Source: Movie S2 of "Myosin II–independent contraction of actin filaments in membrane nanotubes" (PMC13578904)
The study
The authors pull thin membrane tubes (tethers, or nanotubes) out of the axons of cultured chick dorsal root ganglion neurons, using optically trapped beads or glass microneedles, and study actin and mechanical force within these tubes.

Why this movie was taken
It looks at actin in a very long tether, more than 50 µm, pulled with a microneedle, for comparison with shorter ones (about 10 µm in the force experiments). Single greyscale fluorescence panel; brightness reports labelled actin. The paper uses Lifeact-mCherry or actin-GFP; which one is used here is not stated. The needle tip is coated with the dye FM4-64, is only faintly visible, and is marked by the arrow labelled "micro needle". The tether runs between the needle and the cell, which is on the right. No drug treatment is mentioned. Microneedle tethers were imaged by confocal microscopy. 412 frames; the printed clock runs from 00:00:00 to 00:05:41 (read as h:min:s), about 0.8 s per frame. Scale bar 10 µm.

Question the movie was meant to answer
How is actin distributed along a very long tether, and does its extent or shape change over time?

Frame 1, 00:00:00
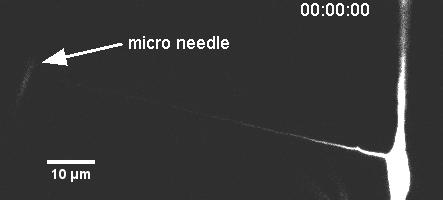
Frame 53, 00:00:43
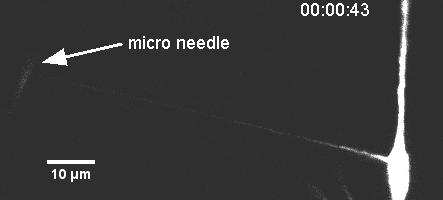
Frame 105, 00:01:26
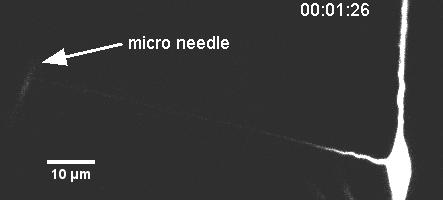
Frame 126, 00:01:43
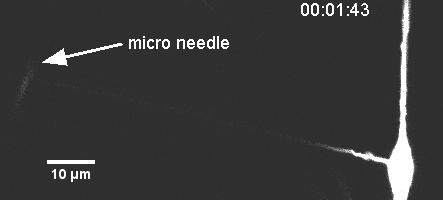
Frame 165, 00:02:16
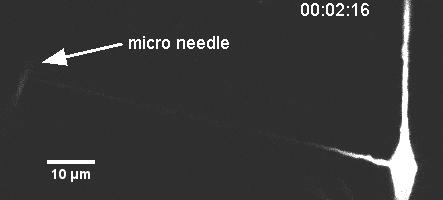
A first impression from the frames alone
Dense patches travel toward the axon far beyond the bright shaft, repeatedly coming into view about 30 µm out. Seen (tracked in the notes): patches start at about 31 and 34 µm in the first 22 s, and another moves from about 31 to 21-22 µm between 265 and 318 s, at about 0.15-0.2 µm/s. The bright actin usually ends within 6-13 µm. Established elsewhere: actin-coupled beads in pulled tethers of other cells move inward at a similar speed (PMC8960877). Inference: steady inward movement without a retreating gradient requires a distal source, such as local nucleation, a growing tip beyond 30 µm, or small fragments carried out by diffusion and then captured. Alternatively the patches are membrane or cargo moving with motors or lipid flow. A source in the tube would mean that the root is not the only place where actin assembles.

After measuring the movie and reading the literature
Actin clumps creep home along a long tube
In one very long membrane tube pulled from a nerve fibre, three small bright spots slide towards the fibre from about 30 µm out, much as actin clumps do in the authors' shorter tubes, but what the spots are and where they form was not tested.

What could not be tested comes first. The movie has one colour, so nothing shows that the spots are filaments rather than membrane or cargo, and there is no bleaching to show whether actin assembles far out in the tube.

What is seen is solid. In a kymograph realigned to the drifting tether, three of three tracked spots move to the axon from beyond the bright shaft. A goes from 30.7 to 26.5 µm at 0.19 µm/s and C from 29.7 to 20.9 µm at 0.17 µm/s. B, about 34 µm out, is slower, about 0.1 µm/s, and less certain. All score at least twice the best of frame-shuffled data. This is one tether, and weaker features near the needle move outward, inward or not at all.

The first reader argued that inward motion without a retreating gradient requires a distal source. For A and B that premise fails: a faint actin strand reaches out to 20-25 µm in 10 of 10 time bins. For C it partly stands. No strand is measurable at its onset in 3 of 3 bins, only 5 of 13 later bins clearly show one, and a dim gap lies between C and the shaft at frame 324. But C brightens as the tether recovers from a dimming, so where it began is unknown.

I still favour dense pieces of a retracting strand, at about 55%. The paper's other movies resemble this. In S1 dense features start near the needle and drift inward with bright actin behind them on the axon side. In S3 they carry ADF, and move outward as well as inward. Against this reading, my tests for a retreating front failed: fixed points do not dim after A or C has passed, and steps fitted at the spots are null or of the wrong sign. A free fragment, cargo or local assembly therefore remain open.

The behaviour is already in the source paper, which says that local actin build-ups occur anywhere along a tether and drift to its base, and plots them in Fig. S5 at 0-49 µm/min. The spots here, at about 7-11 µm/min, fit. What the paper does not single out, in the parts available to me, is their distance from the root in the long tube. Actin-coupled beads on other cells' tethers move inward at similar speed (PMC8960877). A membrane marker, and bleaching 20-40 µm out, would decide what the spots are and where they form.

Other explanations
Detached or severed actin fragment moving alone: about 20%. For: C's gap and no strand at onset. Against: A and B lie with a strand in 10 of 10 bins; no break was watched.

Local nucleation or growing tip beyond 30 µm: about 11%. For: nothing on C's extrapolated path in frames 270-308 (≤0.3 v 4.1 later). Against: dimming at C's onset; A predates the movie; no growth at a spot was seen.

Membrane, vesicle cargo or FM4-64 signal: about 12%. For: one channel; outward and static features near the needle. Against: strand with A and B; similar features in S3 carry actin-GFP.

Noise, drift or focus artefact as the source of the tracks: about 2%. Against: shuffled null and frame-wise realignment.

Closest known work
Nearest: PMC13578904 (source; opened): dense actin features drifting to the base at such speeds in pulled axonal tubes. Left as new: only that three spots do so about 20-34 µm out in a >50 µm tube, beyond the bright shaft; a detail, not a new kind of behaviour.

PMC8960877 (opened, passages): beads coupled to actin move inward on pulled tethers at 150±131 nm/s, read as retrograde flow; external bead, HEK293T and MCF7 cells.

PMC9068697 (opened, passages): cofilin-rich bundles in growth-cone filopodia, occasionally severed, with waves and retrograde flow; natural filopodia, not pulled tubes.

PMC10487789 (opening of abstract only): modelled relay stations renewing actin along nanotubes.

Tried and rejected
Claim that the strand is present 'whenever' spots are: withdrawn; true for A and B, partial for C, absent at C's onset. The p value in a check is not used: two epochs, correlated bins, and the mid-movie tube is itself dimmer (distal 1.0 v 1.4-1.6), hence the matched comparison in a check. Front tests: null or opposite in sign. First automatic tracking of B jumped to the precursor; replaced in a check. Faster baseward texture (0.4-0.5 µm/s) may be the shaft edge; not used.

